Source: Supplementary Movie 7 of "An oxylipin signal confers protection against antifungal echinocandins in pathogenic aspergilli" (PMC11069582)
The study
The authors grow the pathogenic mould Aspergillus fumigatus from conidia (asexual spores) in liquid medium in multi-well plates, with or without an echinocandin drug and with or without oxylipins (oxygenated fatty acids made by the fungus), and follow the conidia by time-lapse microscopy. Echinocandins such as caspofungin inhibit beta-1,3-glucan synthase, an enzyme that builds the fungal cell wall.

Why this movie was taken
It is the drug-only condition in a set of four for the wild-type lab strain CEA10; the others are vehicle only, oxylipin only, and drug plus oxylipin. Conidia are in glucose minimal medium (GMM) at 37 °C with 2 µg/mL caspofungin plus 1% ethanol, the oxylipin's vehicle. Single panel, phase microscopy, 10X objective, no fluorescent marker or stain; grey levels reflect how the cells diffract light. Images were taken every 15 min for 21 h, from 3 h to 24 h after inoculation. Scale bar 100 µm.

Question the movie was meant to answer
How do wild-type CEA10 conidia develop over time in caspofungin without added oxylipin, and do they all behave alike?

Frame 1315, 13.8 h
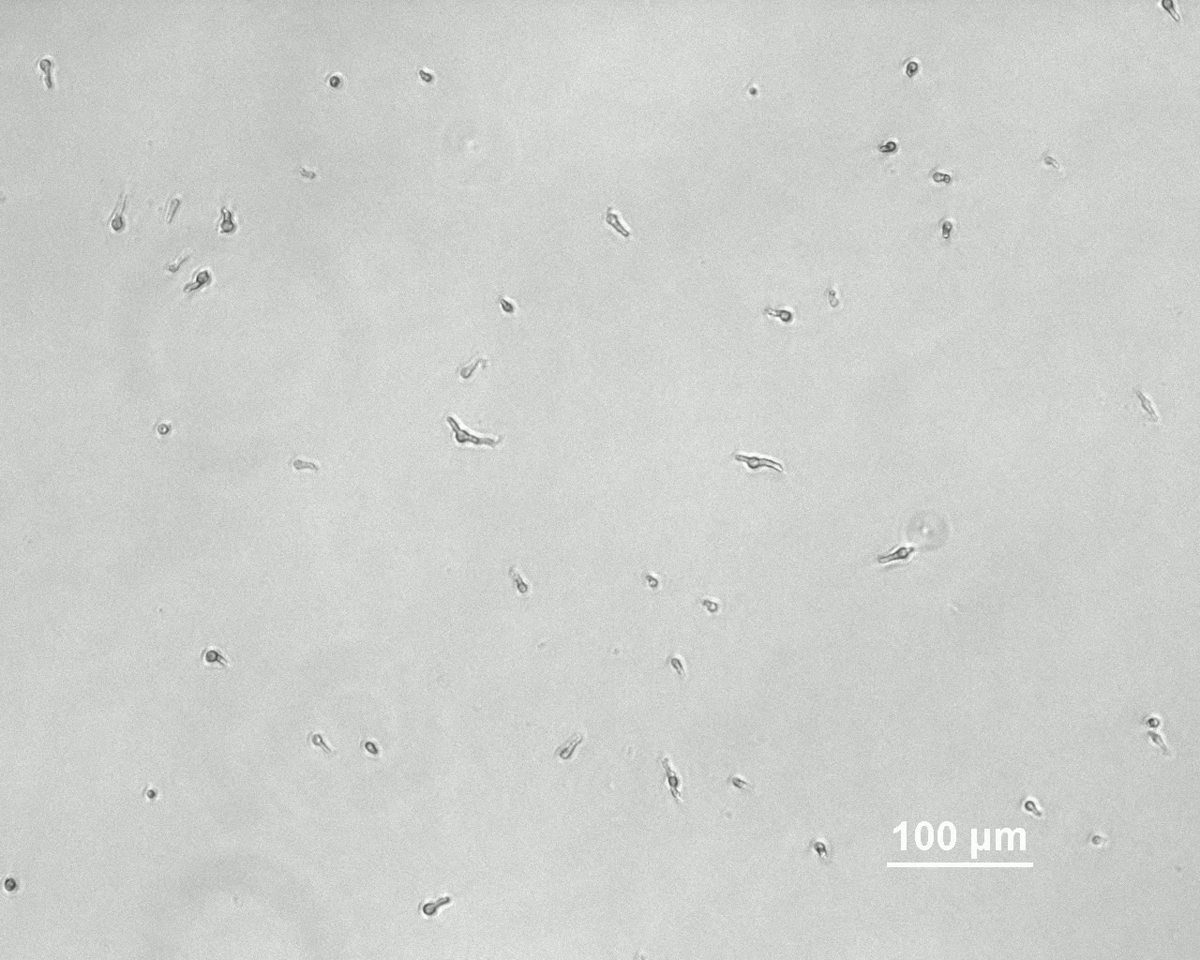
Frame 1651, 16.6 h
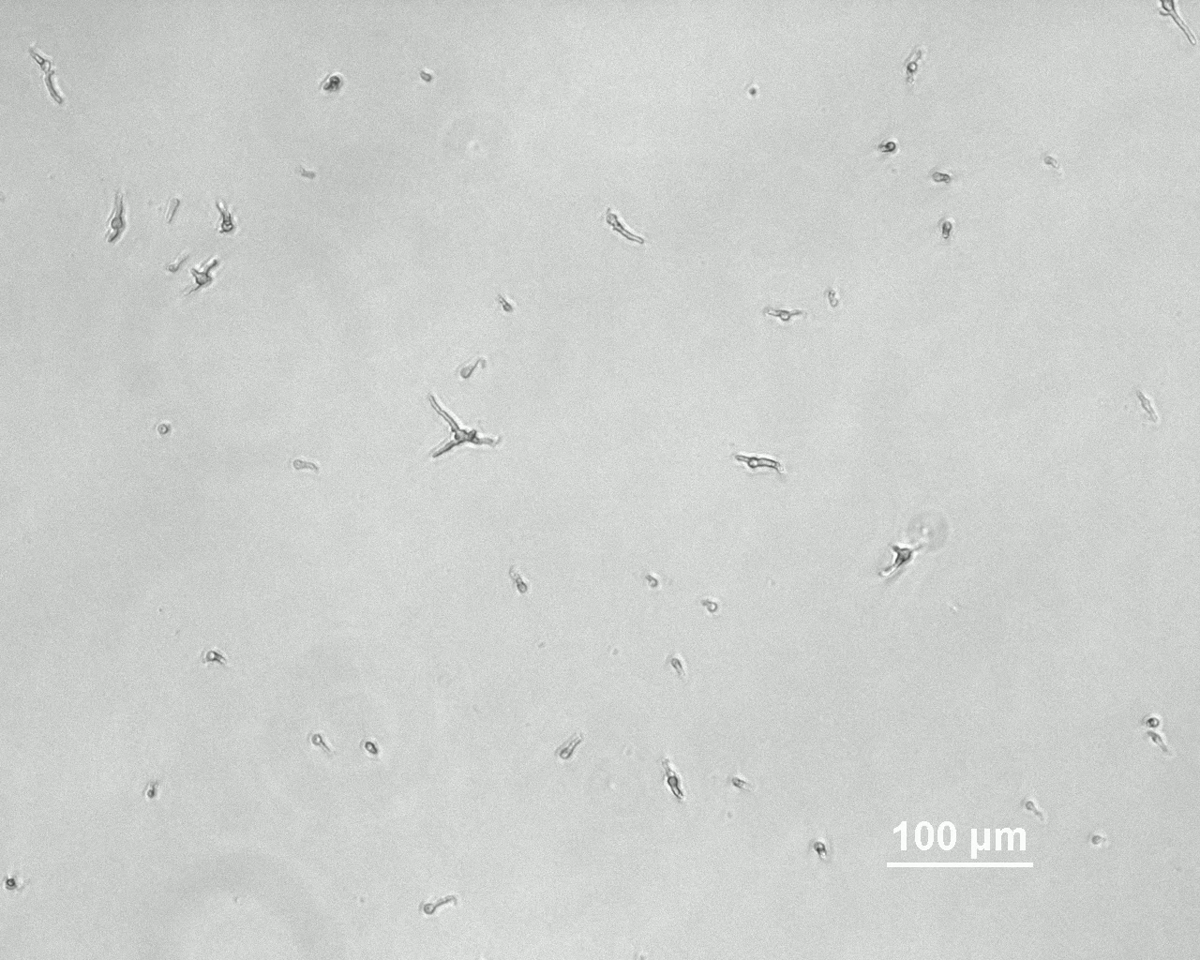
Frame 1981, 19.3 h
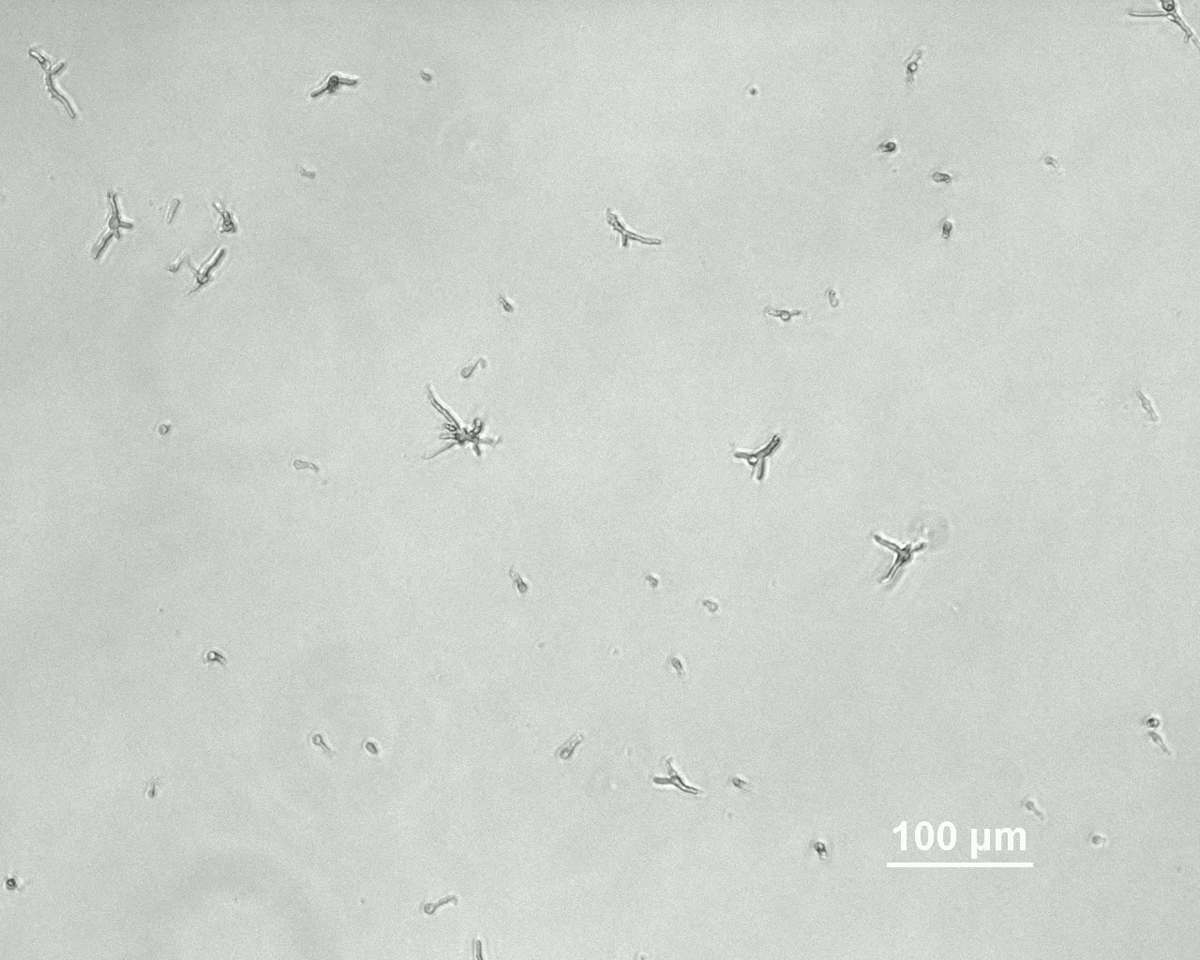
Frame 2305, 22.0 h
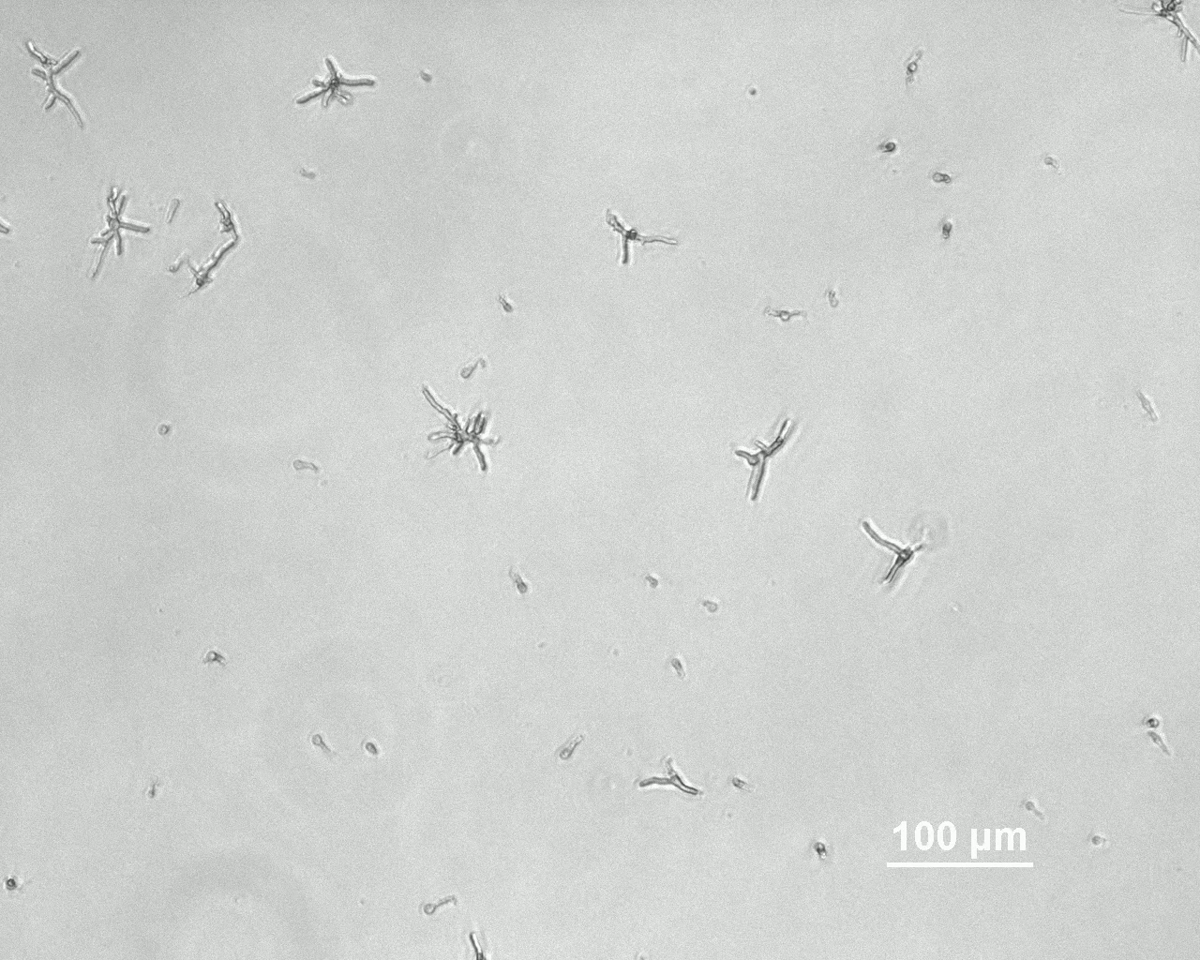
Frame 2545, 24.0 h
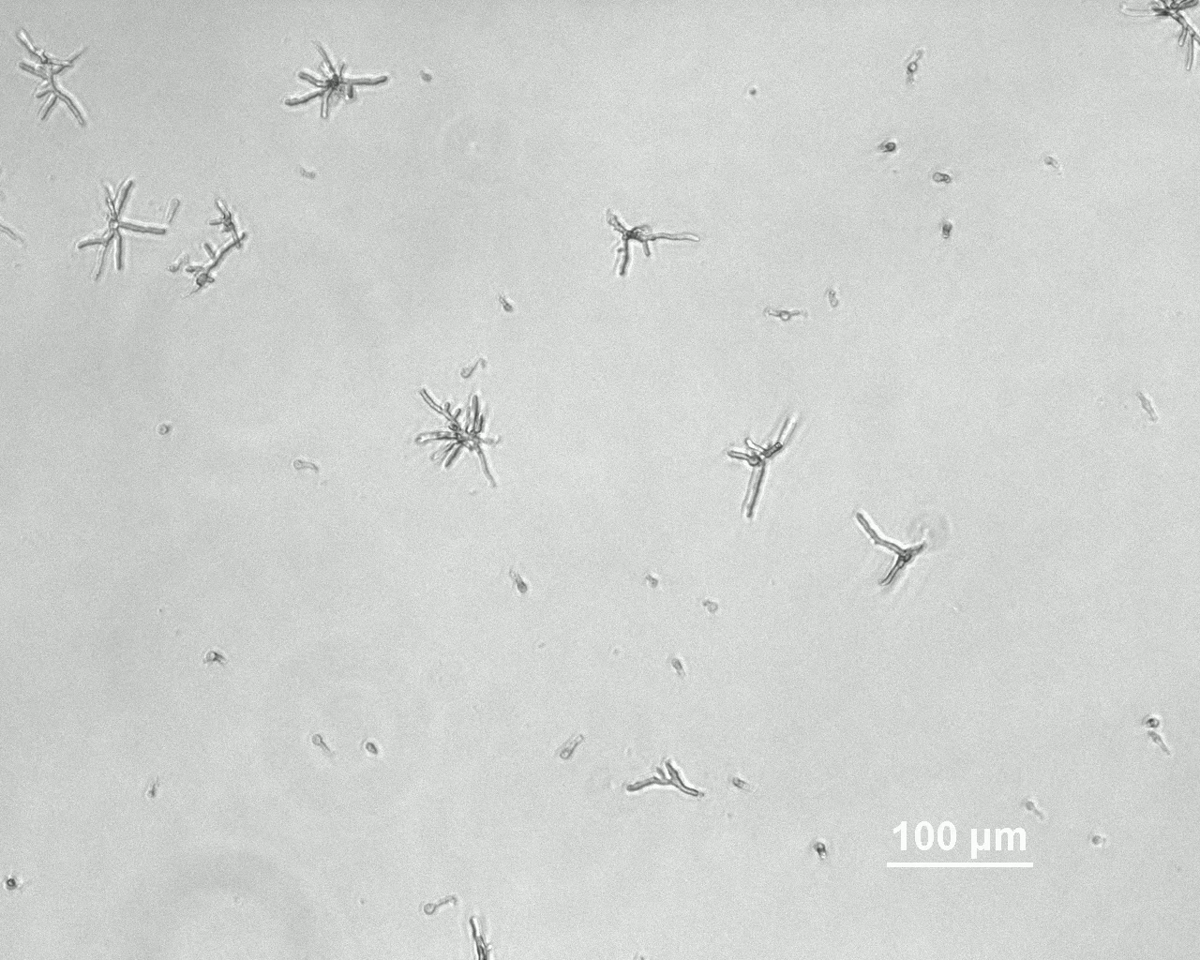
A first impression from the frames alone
New branches appear before an arm empties, not only after. In the largest colony, short branches crowd out of the body from about 17 h, and two long arms lose contrast at about 17.7 h. In the left germling of the upper-left cluster, several arms and a side branch on the long lower arm are present by 21.0-21.6 h. The outer part of that arm pales between 21.6 and 22.0 h, while the side branch stays dark and later lengthens. This order is awkward for a simple account in which tips burst and branching is the repair. Inference: a failing tip may stall or lose vesicle delivery first, releasing polarity machinery to new sites, so that rupture comes last. Alternatively, a common wall-stress signal drives both. Only two clear cases, so chance is not excluded.

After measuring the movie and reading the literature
Branches can precede tip loss under caspofungin
In 10 of 14 arm-loss events in one caspofungin movie, a new outgrowth had appeared in the colony within the two hours before, but the doomed tips kept growing in all 8 arms tracked and most outgrowths also followed an earlier loss, so the order alone does not show that a failing tip sets off branching.

First, the limits. All 8 drug-only colonies scored lost an arm, so there is no loss-free control in the same condition. Two counts also go against my reading that branching and loss are independent: outgrowths are enriched in the 2 h before a loss and scarce in the hour after.

The observation is real. In the largest colony, buds are present by 15.0-17.5 h and two arms pale together between 17.50 and 17.75 h. In the upper-left germling a side branch appears at 20.75-21.0 h; the outer arm pales between 21.75 and 22.00 h, and the branch stays dark and lengthens. Two more colonies show this order, and one Af293 colony. Overall, an outgrowth appeared in the prior 2 h in 10 of 14 losses and in the prior hour in 7 of 14 (from the a check table).

The inference is weaker. Both headline colonies had already lost an arm at 12.50-12.75 h, and 34 of 48 outgrowths follow an earlier loss. Before a colony's first loss, side branches beyond a second germ tube or arm were seen in only 2 of 8 colonies. Doomed tips do not stop: 0 of 8 tracked arms, with two slowing clearly, two slightly and four not. Stalls shorter than 15 min would be missed.

Two colonies in drug plus oxylipin, without a clear in-focus loss, branch at 1.09/h, as much as the busiest drug-only colony. This is suggestive only, because the oxylipin itself promotes branching, and the first reader's refutation condition is therefore met only in cotreatment.

The hand-scored rates are 0.85/h in the 2 h before loss against 0.34/h elsewhere (P=0.008; 0.076 without one colony), no significant excess in the last hour (P=0.22), and 1 event in the first hour after (P=0.012). Scoring was unblinded and not corrected for size.

The simplest account, about 0.65 likely, is that the drug causes frequent branching and separately bursts growing tips. Cause and septa are untested. Side branches sit on the surviving part in two arms, but the Af293 fork sits on the part that pales.

The paper reports the branching shift, tip-confined lysis, and hyperbranching without lysis under oxylipin, not the arm-level order in the text and figures seen. The nearest paper opened shows lysis and subapical branching overlapping in the same hyphae; Walker and colleagues report hyperbranching after lysis. This is a detail of known behaviour.

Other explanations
1. A failing tip stalls first and releases polarity machinery. For: 2 of 8 arms slow clearly (UL lower, top NW) and 2 slightly (big E, big NW); 2 h enrichment. Against: 4 of 8 do not slow, 0 of 8 stop. A stall under 15 min would be missed. 0.08.

2. Branching as repair of an earlier loss. For: both headline colonies lost an arm at 12.75 h; 34 of 48 outgrowths follow some loss. Against: only 1 outgrowth in the hour after loss; side branches before a first loss in 2 of 8 colonies. 0.10 as main cause, likely a contributor.

3. One wall-stress signal drives both. Fits the 2 h enrichment; untested, needs a reporter. 0.10.

4. More branching raises lysis risk (more tips, shared supply). Fits the enrichment. Against: in Movie 8 branching is high with few clear losses, but oxylipin protects tips there, so this is weak. 0.05.

5. Focus or display artefact. Against: one-step, segment-limited, lasting change. 0.02. Focus does shift in some arms (c634, c902), so those losses are less certain.

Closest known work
Nearest: PMC12884456 (opened, passages): live imaging of A. fumigatus in caspofungin; tip lysis, subapical branching, intrahyphal regrowth. In one hypha lysis is at 3:45 and 5:00 and branching at 4:00-8:00, so they overlap. Same phenomena; differs in using preformed hyphae. Left as new here: per-colony order and branch rates around 14 losses in germinating CEA10 conidia.

PMC4576100 (opened, passages): lysis of most tips first, then hyperbranched chitin-rich growth; the opposite order to the cases here.
PMC3334906 (opened, passages): microcolonies grow slowly while tips lyse; no order in the passages read.
PMC13321839 (opened, opening sections): ZfpA, chitin and tip lysis; no order in the part read.
PMC5610538: could not be opened, so a close precedent there is not excluded.

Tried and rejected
Tip stall before loss: 8 arms tracked, 0 stop, 2 slow clearly. One control trace (902 NW) was misplaced because the colony moved, and was dropped. Enrichment: a first table double-counted overlapping windows and missed late events of the largest colony (13 losses); rescored as a union with 14. Other colonies were not re-examined late at high zoom, so ascertainment bias favours the pre-loss windows. Blinded scoring, size matching and a loss-free drug-only control were not possible. A first crop of the largest colony was misplaced and corrected. Drift and repeated frames do not explain the effect.

